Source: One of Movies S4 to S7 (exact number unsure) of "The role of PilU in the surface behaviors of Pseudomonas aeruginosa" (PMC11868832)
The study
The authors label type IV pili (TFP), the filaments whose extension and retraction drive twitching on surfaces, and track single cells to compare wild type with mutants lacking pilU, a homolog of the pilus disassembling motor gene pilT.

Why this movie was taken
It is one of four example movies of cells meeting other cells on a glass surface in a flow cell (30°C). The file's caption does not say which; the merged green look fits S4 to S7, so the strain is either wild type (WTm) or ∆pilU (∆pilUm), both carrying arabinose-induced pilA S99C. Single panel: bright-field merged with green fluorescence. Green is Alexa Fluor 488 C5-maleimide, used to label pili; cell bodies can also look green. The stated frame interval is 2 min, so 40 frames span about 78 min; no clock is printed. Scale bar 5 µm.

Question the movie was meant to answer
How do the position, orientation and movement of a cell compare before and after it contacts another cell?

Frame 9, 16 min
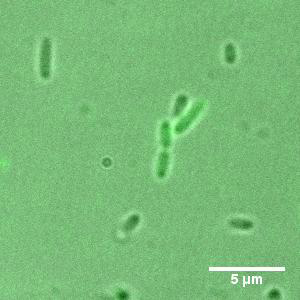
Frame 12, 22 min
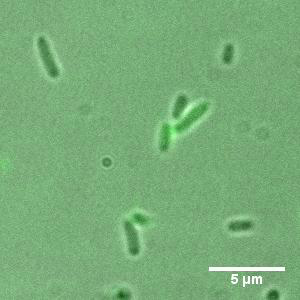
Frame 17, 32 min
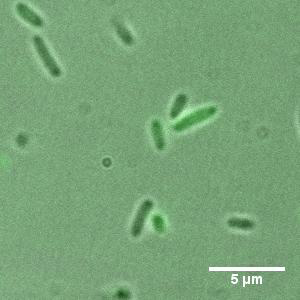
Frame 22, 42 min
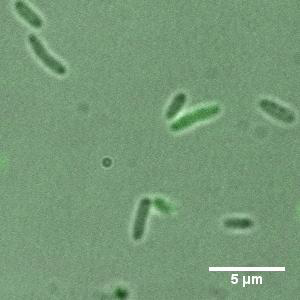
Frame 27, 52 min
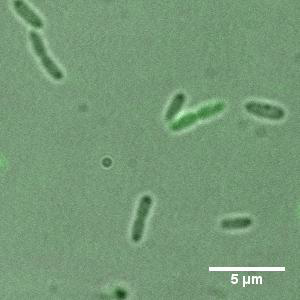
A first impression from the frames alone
The daughter works its way around a neighbour's outline, docks at the opposite pole, then leaves. Seen: the labelled daughter reaches the neighbour's upper end (22 min), is at the lower end by 24-26 min, rounds that pole (28 min), climbs the flank in small steps (30-34 min), stands nearly on end by the upper pole (36 min), stays pole-to-pole there until 46 min and is gone by 48 min. It stays foreshortened and within about a micrometre of the neighbour for over 20 min. Simple tethering to one spot on glass does not fit, because its attachment point shifts along the neighbour. Inference: its pili or pole may grip the neighbour's envelope, or matrix around it, rather than only the glass, making the neighbour a track. This is richer than a single touch-turn or touch-upright event. Caveat: the neighbour itself reared and turned at 24 min, so the early change of ends is partly relative motion.

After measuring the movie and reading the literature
A bacterium lingers and shifts beside its neighbour
In one movie, one bacterium that had separated from its sister stayed, mostly half-standing, beside another bacterium for about 24 minutes and moved from one end of it to the other before leaving, but whether it held on to the neighbour or to the glass was not tested.

The test that would decide the interpretation is missing: no frame shows which surface the daughter holds, and imaging at seconds, inert-rod partners and ∆pilA cells are not available. Everything below is one cell in one encounter; the passage from end to end was found in 0 of 5 other movies opened, viewed at selected frames.

The cell is a green-labelled daughter that left its sister and met a weakly labelled rod. Fig 4B uses the same field and cell as its wild-type touch-upright example, so the movie is S5, WTm. The paper's track stops at 22 min, at first touch.

What follows is real. With the stage steady, the daughter is near the neighbour's upper end at 22 min, beyond its lower end at 26 min, and passes from -1.02 to +1.01 µm along its axis between 28 and 36 min, mostly while the neighbour is still. It stays by the upper pole until 46 min and is absent at 48 min. It is short in projection in 12 of 13 frames, with the raised pole outward in 9 of 13.

Two parts of the wording fail. The neighbour reared at 24 min and may have flipped, so which physical pole was first touched is unknown. And the bodies are about 0.5 µm apart along the side, so climbing the flank in contact is not shown.

For glass walking: one short cell without a partner held within 1.1 µm for 26 min and then left its spot, though its tilt is assumed. In s007 one tilted cell stayed beside others for about 30 min, nearly fixed in the laboratory frame while the adjoining cell divided and shifted. At the paper's retraction speed the passage would take about 11 s, far below the 2-min sampling.

Against it: the daughter was within 0.69 µm of the neighbour in 13 of 13 frames, and its passage is longer than an undirected walk of the same step size would give (2.03 against 0.82 µm), a weak estimate. The run of five same-sign steps is not unusual (27%). For a grip on the neighbour there are also green haze at the contact at 46 min and one 11° turn of the neighbour, but no pilus bridge.

I favour a touch-upright cell walking on one pole near a partner (about 55%), with cell-to-cell grip at about 25% and re-landing or exchange at about 15%. The nearest opened papers are the source and PMC10519157, which describes collision-induced reversal. What is left as new is small: in this cell, touch-upright was followed by movement and departure. The literature search was limited to mostly abstracts.

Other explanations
1. Pilus- or pole-mediated grip on the neighbour or on local matrix (first reader's idea), about 25%. For: nearness in 13 of 13 frames; green haze over the contact at 46 min and green signal near it at 22 min; the neighbour's axis turned about 11° (27° to 16°) in the interval in which the daughter reached its upper pole, n=1. Against: no pilus bridge resolved; gap along the side; on that turn the upper pole hardly moved; in s007 one tilted cell's bright spot stayed within 12 x 10 px over frames 366-438 while the adjoining cell divided and its daughter shifted. Limits of that case: brightest-pixel tracking, two tilted cells present before frame 370, and the neighbour itself nearly still until about frame 420.
2. Detachment and re-landing, or exchange with another labelled cell, between frames, about 15%. For: 1.7 µm steps at 22-24 and 26-28 min; 2-min sampling. Against: similar green level, 18-28, in the 11 of 13 frames measured, and mostly ordered positions from 28 to 46 min.
3. Flow pushing the free end, about 3%. Against: the raised end points lower left (24-26 min), down (28-30 min), then right (34-46 min).
4. Stage drift or spliced frames: rejected. A single fixed tether on glass: excluded by the 2 µm move, if the cell is the same one.

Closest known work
Nearest, opened: PMC11868832 (source): same event, first contact and standing up reported; left over are the 24 min that follow, in one cell. PMC10519157 (opened only at passages on collision): twitching P. aeruginosa reverse polarity spontaneously or on collision; same organism and cell-cell encounters, but under agarose and about reversal, not a tilted stay beside a partner. Not opened, search text only: PMC5515259, PMC5385500, PMC11125545, pilus-driven motility on surfaces, not around partners; PMC6910820, single-cell exploratory motility in response to secreted S. aureus factors; PMC10281587, type IV pili-dependent interaction in T6SS competition; PMC6581867, pilus retraction stands Caulobacter cells upright and promotes walking-like movement, without a partner cell.

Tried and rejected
Stage drift and repeated frames: rejected; the first spot-centroid drift measure was noisy and was replaced by registration. Sign-run test: not unusual, p about 0.27. Random-walk comparison, 2.03 against 0.82 µm: points against undirected walking but is circular and rests on four steps. Green-minus-red maps too blocky from compression to resolve pili. Automated short-object search in s005, s007, s008 picked up many merged-colony fragments and served only to guide viewing. Needed but not possible here: imaging at seconds to see the attached pole and pili; encounters with inert rods; ∆pilA and exopolysaccharide mutants; many encounters in partner-centred coordinates for WTm against ∆pilU. Strains of the 30 s movies were not established. No analysis calls remained at the final check.

